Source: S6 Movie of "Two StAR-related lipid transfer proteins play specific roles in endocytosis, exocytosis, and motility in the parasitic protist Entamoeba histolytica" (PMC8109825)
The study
The authors examine two START-domain lipid transfer proteins, EhLTP1 and EhLTP3, in E. histolytica trophozoites. They silence or overexpress each one, test uptake, secretion and movement, and film GFP-tagged versions in living amoebae. These amoebae can take in whole dead host cells (phagocytosis) or nibble pieces from live ones (trogocytosis).

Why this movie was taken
It belongs to the set following each GFP-tagged protein while amoebae meet mammalian cells. Here the trophozoites express EhLTP3 with GFP at its amino terminus (green, shows where the tagged protein is). They were given pre-killed CHO cells (hamster cell line) stained with CellTracker Blue (blue). Single panel, two colours, Zeiss LSM780 with 63x oil objective, 35°C. There are 17 frames; the last is black over most of its area, perhaps an incomplete scan. Frame interval and scale are not given, and no clock or scale bar is visible in the first or last frame.

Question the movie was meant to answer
Where is GFP-EhLTP3 in a live amoeba while it interacts with a dead host cell, and does its distribution change over time?

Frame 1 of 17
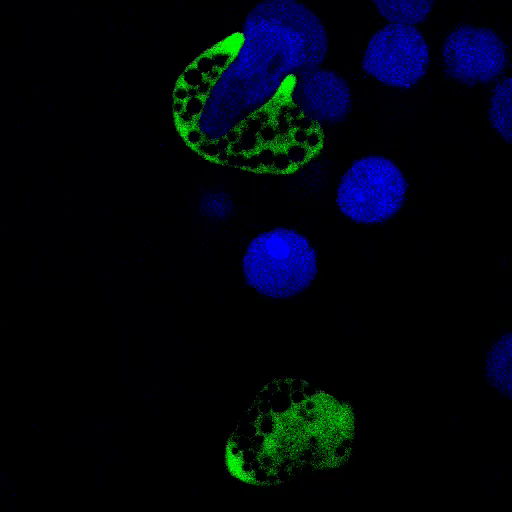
The upper trophozoite is already engulfing a dead CHO cell. Its two arms form a deep, open phagocytic cup around prey that tapers toward the cup base. The prey's broad outer end lies just beyond the arms, overlapped by a dimmer, rounded profile that is probably a separate CHO cell. The taper suggests the prey is deformed as the cup grips it, though it may have been misshapen before. In E. histolytica, surface lectins and other receptors bind prey, and actin then pushes the rim forward while membrane is supplied and the lipids signalling at the cup change. START-domain proteins bind lipids and can carry them between membranes, so the movie asks whether EhLTP3 gathers where this remodelling occurs.

GFP-EhLTP3 fills the cytoplasm, is excluded from the many round vacuoles, and is most concentrated in the two advancing tips of the cup. The cup base lining the prey shows no comparable band, which points to the extending rim rather than all membrane touching prey. The tips lack vacuoles, which would raise signal somewhat, and there is no free-GFP control here.

The lower amoeba touches no prey visible in this plane, yet it has a bright patch at one edge. Enrichment therefore may not require prey contact; that patch could be a pseudopod or the cell's rear, and its movement should tell which.

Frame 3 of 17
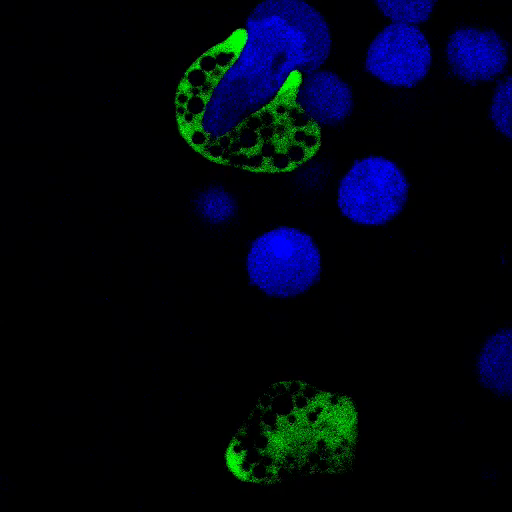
The amoeba is still holding an open phagocytic cup, and engulfment has barely progressed. After allowing for the field's slight drift, both arms may have crept a little further along the prey, but the mouth is no narrower and the prey finger sits no deeper. Meanwhile the lobe behind the shorter arm has pulled in slightly and its vacuoles have shifted, so cytoplasm is still moving. The amoeba may be feeding cytoplasm into the arms, or pausing because a large, stiff prey resists being squeezed.

GFP-EhLTP3 stays concentrated at both tips, so this enrichment persists rather than being a brief pulse. The cup base still shows no matching band, which again favours the rim over general prey contact. The engulfed prey appears brighter, but so do several free CHO cells, which suggests a focus change.

The lower amoeba keeps its edge patch without clear travel, leaving front or rear unresolved.

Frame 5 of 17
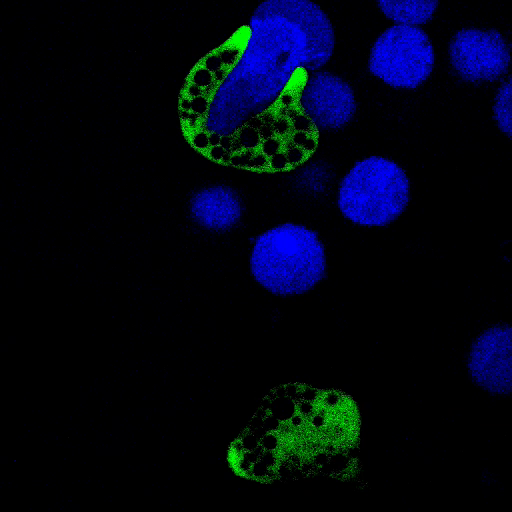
The amoeba is pushing cytoplasm into the shorter arm of its phagocytic cup. A vacuole at that arm's root has moved toward the tip, the tip has advanced slightly along the prey beyond the field's drift, and the lobe behind has drawn in a little more. This supports the earlier idea of cytoplasm being fed forward, probably by actin-driven extension with contraction behind. The longer arm barely gains, and the mouth stays wide open with the prey finger no deeper, so engulfment remains slow.

GFP-EhLTP3 now fills a somewhat longer stretch of the shorter arm's tip, following the extending region. The same arm's outer flank lies against a second CHO cell without a bright band, so prey contact alone does not appear to be enough for enrichment. The focal plane may be shifting, however, so small brightness changes are unreliable.

In the lower amoeba the edge patch looks smaller while the opposite side is broad and vacuole-poor. That side could be the front, but the cell has not clearly moved.

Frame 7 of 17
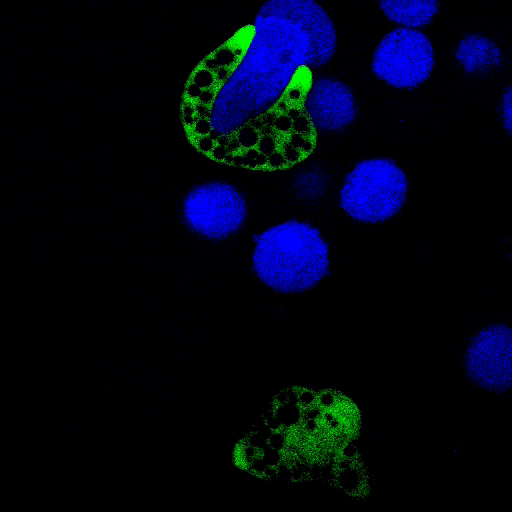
The upper amoeba keeps moving cytoplasm into the shorter arm of its cup: the vacuole at the root has moved further toward the tip, smaller ones lie behind it, and the lobe at the back has drawn in again. Both tips gain only slightly beyond the drift. The prey finger is no deeper and the mouth no narrower, so resistance from the bulky prey remains plausible.

GFP-EhLTP3 still fills both tips, and the advancing vacuole stops beneath the bright cap. The cap probably holds a dense actin meshwork that excludes organelles, so some of its brightness may reflect crowded-out vacuoles rather than specific recruitment.

The lower amoeba has progressively put out a new lobe, dim and containing vacuoles, unlike a typical clear pseudopod. If this is true extension rather than a lobe coming into focus, protrusion alone does not concentrate EhLTP3. Its old edge patch has shrunk and pulled in slightly, favouring a retracting edge, while vacuoles now enter the broad side without it advancing, weakening my suggestion that it is the front.

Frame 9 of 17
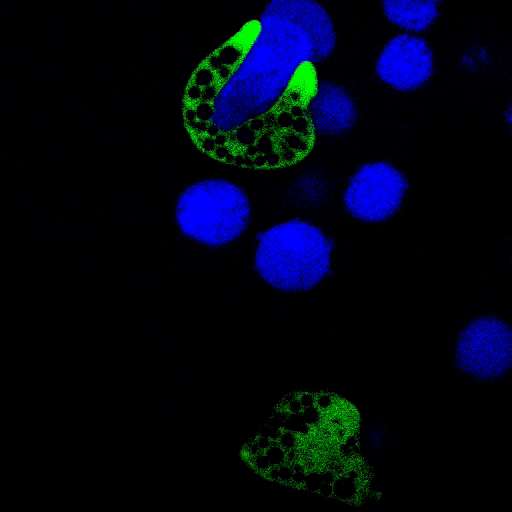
The upper amoeba is now extending the cup's rim itself. Both tips advance along the prey while neighbouring free CHO cells stay put or shift slightly the other way, and the longer arm's tip leans inward, perhaps narrowing the mouth a little. The prey finger goes no deeper, so the rim is probably climbing over the prey, driven by actin, rather than pulling it in.

GFP-EhLTP3 fills a longer, wider cap on the shorter arm, which bulges against the second CHO cell. The vacuole that had followed this tip now lags and looks smaller, perhaps leaving focus. The enriched zone thus grows with the rim, yet crowded-out vacuoles remain a partial explanation. Whether the second cell's contact matters is unclear.

In the lower amoeba, the edge patch shrinks to a point as that edge pulls in, while the opposite lobe broadens and reaches farther, still dim. This strengthens the retracting-edge reading, although changing focus limits confidence.

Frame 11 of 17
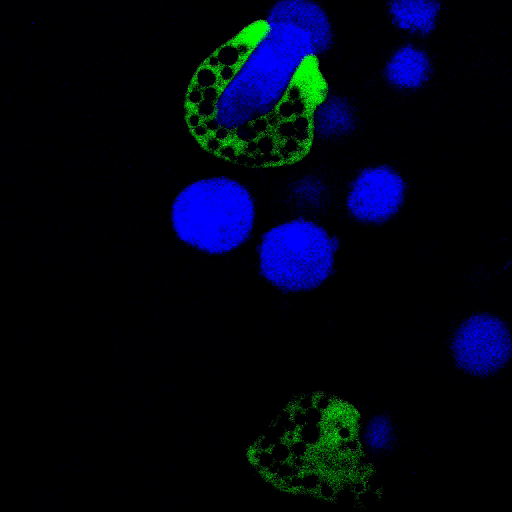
The amoeba is now extending the shorter arm of its cup in two directions. Its tip climbs farther along the prey, while its outer flank swells steadily into a side lobe beside the second CHO cell. With the longer tip leaning inward beyond the drift, the mouth narrows slightly. The prey finger goes no deeper, supporting rim advance over pulling.

GFP-EhLTP3 fills this new lobe nearly as brightly as the tip, with vacuoles gathered beneath it. Enrichment thus follows outward expansion as well as the edge gripping the prey. The lobe may be a pseudopod probing the second cell, or actin-rich cytoplasm bulging where the arm is squeezed; no second cup is visible, although that cell is dimming out of focus. Exclusion of vacuoles still cannot be separated from recruitment.

A CHO cell comes into focus beside the lower amoeba, so prey may have lain just outside the plane earlier. The cytoplasm facing it is modestly brighter but was so before the cell appeared, and the bright area is shrinking, so nothing here suggests a response to the prey. No cup forms. The opposite lobe is now faint and ragged, making its earlier extension less certain as focus shifts.

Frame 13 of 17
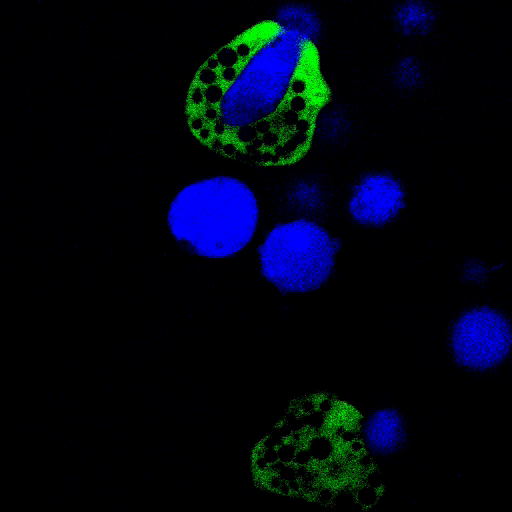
The amoeba is now closing its cup. Both tips lean inward, the shorter arm advancing most along the prey, so the mouth falls to roughly half its earlier width and the prey tapers to a neck there. The base of the prey finger stays at the same depth, again favouring a rim that climbs and tightens over one that pulls. Actin growth probably drives the tips together, perhaps with myosin contraction; during red-cell uptake, myosin IB is present where the amoeba's cup closes (PMC3531509). Several free CHO cells dim as the focus shifts, including the one overlapping the prey's outer end, so part of the narrowing could come from slicing the cup at another level.

GFP-EhLTP3 remains highest in the converging tips. On the shorter arm the enriched zone becomes longer and thinner, while vacuoles advance beneath it. The side lobe sharpens to a blunt point without growing. No cup is seen on the second CHO cell, but that cell has almost left focus, so a second attack can be neither supported nor excluded here.

The lower amoeba's bright area beside its neighbouring CHO cell shrinks without a cup forming, so proximity to prey is not building sustained enrichment there.

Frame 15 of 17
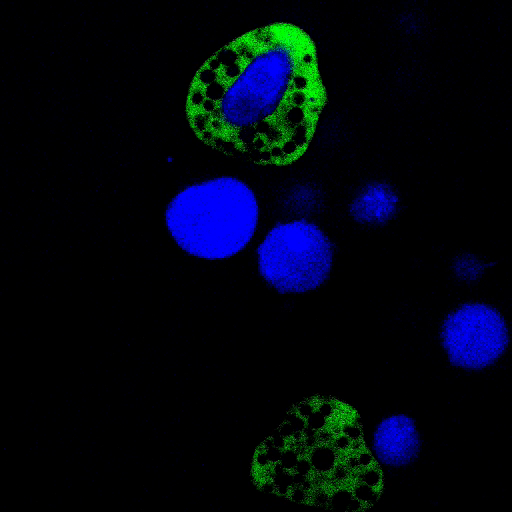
The amoeba has apparently sealed its cup. The two tips first meet over the prey neck, then a continuous, thickening bridge of cytoplasm covers it, while the enclosed prey's near end withdraws inward and its base stays put. Actin-driven rim advance and membrane fusion probably close the phagosome. The rounded profile outside, probably a separate CHO cell overlapping the prey, vanishes as other CHO cells on that side fade from focus. Because the prey's own outer edge lay at the mouth before closure, whole-cell uptake seems likelier than biting off a piece, but an open mouth or remnant could lie outside this plane.

GFP-EhLTP3 from both tips now forms one cap at the closure site, without a matching ring around the enclosed prey. On the longer arm's side the signal falls as vacuoles move in, and small vacuoles also enter the shorter arm and its shrinking lobe. Enrichment thus seems to loosen where extension ends, though recruitment and vacuole exclusion remain linked.

The lower amoeba's CHO neighbour shifts a little but stays close, with no cup. On the far side, the amoeba's old bright edge rounds out and brightens again without advancing. That weakens the reading of it as simply a fading, retracting edge, although focus could contribute.

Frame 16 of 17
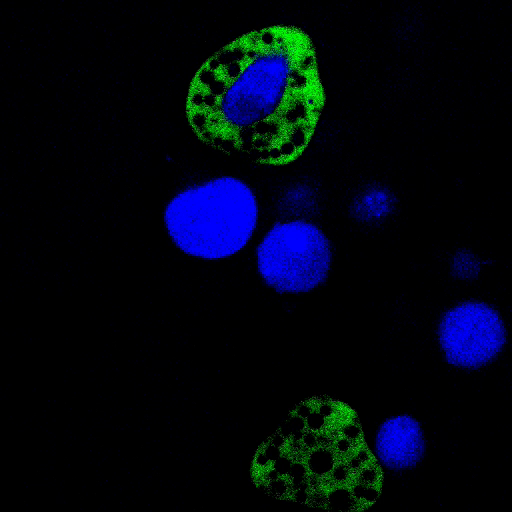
The amoeba appears to be settling after closing its cup. Cytoplasm covers the prey's former neck, and the enclosed prey's near end rounds and withdraws inward while its base stays put. The outer edge over the closure site also draws in slightly, so the sealed phagosome is probably relaxing or being compacted, although prey slipping out of focus could shorten it too.

GFP-EhLTP3 becomes less intense in the closure cap as vacuoles enter it, including a clear one near the former longer tip, and no ring forms around the prey. This supports loosening after closure, with vacuole exclusion still a partial explanation. However, the shorter arm's flank stays bright without extending, so enrichment does not simply track ongoing protrusion.

A tiny CellTracker-positive spot, already faintly visible in that flank, is now clearer in a small vacuole; it may be a CHO fragment, but its uptake was not seen.

The lower amoeba barely changes. Its CHO neighbour remains very close to its edge, still without a cup.

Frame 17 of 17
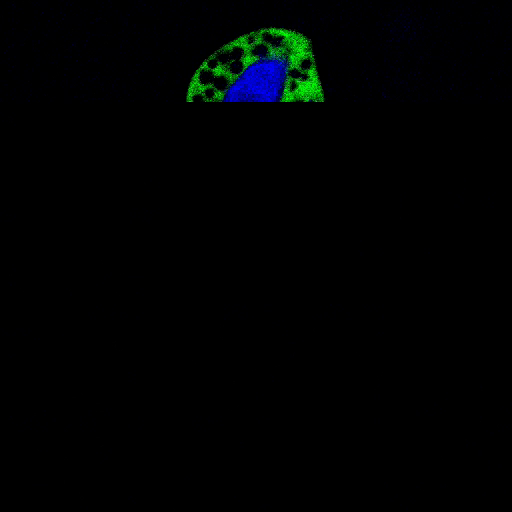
The amoeba keeps its prey enclosed and continues to settle after closure. The scan stops partway through this cell, so only the half around the closure site can be read; the missing cells did not disappear. Cytoplasm still covers the former neck, and the prey's near end stays just beneath it with little further withdrawal. More vacuoles occupy the cap, including one beside the prey's end, and the outer edge there draws in slightly. The extending rim is probably giving way to ordinary vacuole-filled cytoplasm as its actin disassembles.

GFP-EhLTP3 weakens further in the cap and forms no ring on the visible prey boundary, while the shorter arm's flank stays bright. Over the movie, EhLTP3 is thus highest in the extending cup tips, meets at closure and then disperses incompletely. Without a free-GFP or membrane marker, vacuole exclusion and focus shift could explain part of this pattern, and lipid transfer itself is not shown.

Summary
*E. histolytica* engulfs prey by extending a rim of cytoplasm around it, normally driven by actin, until the membrane fuses behind the prey; actin and fusion were not labelled here. In frame 1 the upper amoeba already holds a dead CHO cell in a deep, open cup. Through frame 7 the arms advance slowly and the mouth keeps its width, while vacuole-bearing cytoplasm moves into the shorter arm. In frames 9–11 both tips climb along the prey, and the shorter arm swells sideways. The mouth falls to about half its starting width by frame 13; the tips meet in frame 14 and the cup appears closed by frame 15, although a focus change could mimic part of this. In frames 16–17 vacuoles enter the former rim as the cell settles.

The prey's inner end is not drawn deeper while the arms lengthen by roughly 10–20%, so the rim seems to climb over it rather than pull it in. The rounded profile beyond the mouth is probably a second CHO cell overlapping the prey, because the prey has its own outer edge from frame 1. Elapsed times are unknown.

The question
The movie answers partly. GFP-EhLTP3 is distributed through the cytoplasm, excluded from vacuoles and highest in the cup tips (frames 1–13). Its distribution does change: the enriched zone lengthens on the shorter arm and fills its side lobe (frames 9–11), merges at the closure site (frames 14–15), then weakens there as vacuoles enter (frames 16–17). No matching band lines the cup base or the enclosed prey, and the shorter arm's flank stays bright after closure. In the paper's separate free-GFP movie, a vacuole-poor pseudopod is only about 1.2–1.4 times as bright as vacuole-free cytoplasm; the tips here are at least twice as bright, and clipped by the display. Vacuole exclusion alone is therefore probably not enough, but free GFP was not filmed during engulfment, so thickness remains possible. One engulfment event, shifting focus and a truncated last scan also limit the answer, and lipid transfer is not shown.

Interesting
1. The side lobe becomes nearly as EhLTP3-rich as the tip, with no cup seen on the neighbouring CHO cell before it leaves focus (frames 9–13). EhLTP3 may mark actin-rich cortex generally; the lipid-binding actin nucleator EhC2B also gathers in pseudopods and cup tips (PMC7197785). I am moderately sure of the pattern but unsure of the cause. Image free mCherry and an F-actin reporter together with GFP-EhLTP3, then inhibit actin assembly.

2. The lower amoeba has a bright edge patch away from visible prey, which shrinks as that edge draws in (frames 1–10) but brightens again without advancing (frames 14–16). EhLTP3 may come and go in cortex unconnected with prey, at a rear or a fading pseudopod. Confidence is low because focus shifts. Volumetric tracking with a myosin II marker would tell these apart.

3. The prey is elongated inside the cup and stays so after apparent closure (frames 1–16). The amoeba may squeeze dead cells; biting off part is less likely because the prey's outer edge lies at the mouth before closure, but is not excluded. Its shape is clear, but the squeezing is uncertain, since the prey could have been elongated already. Three-dimensional imaging with a prey membrane dye and measured prey volume, with and without myosin inhibition, would test this.

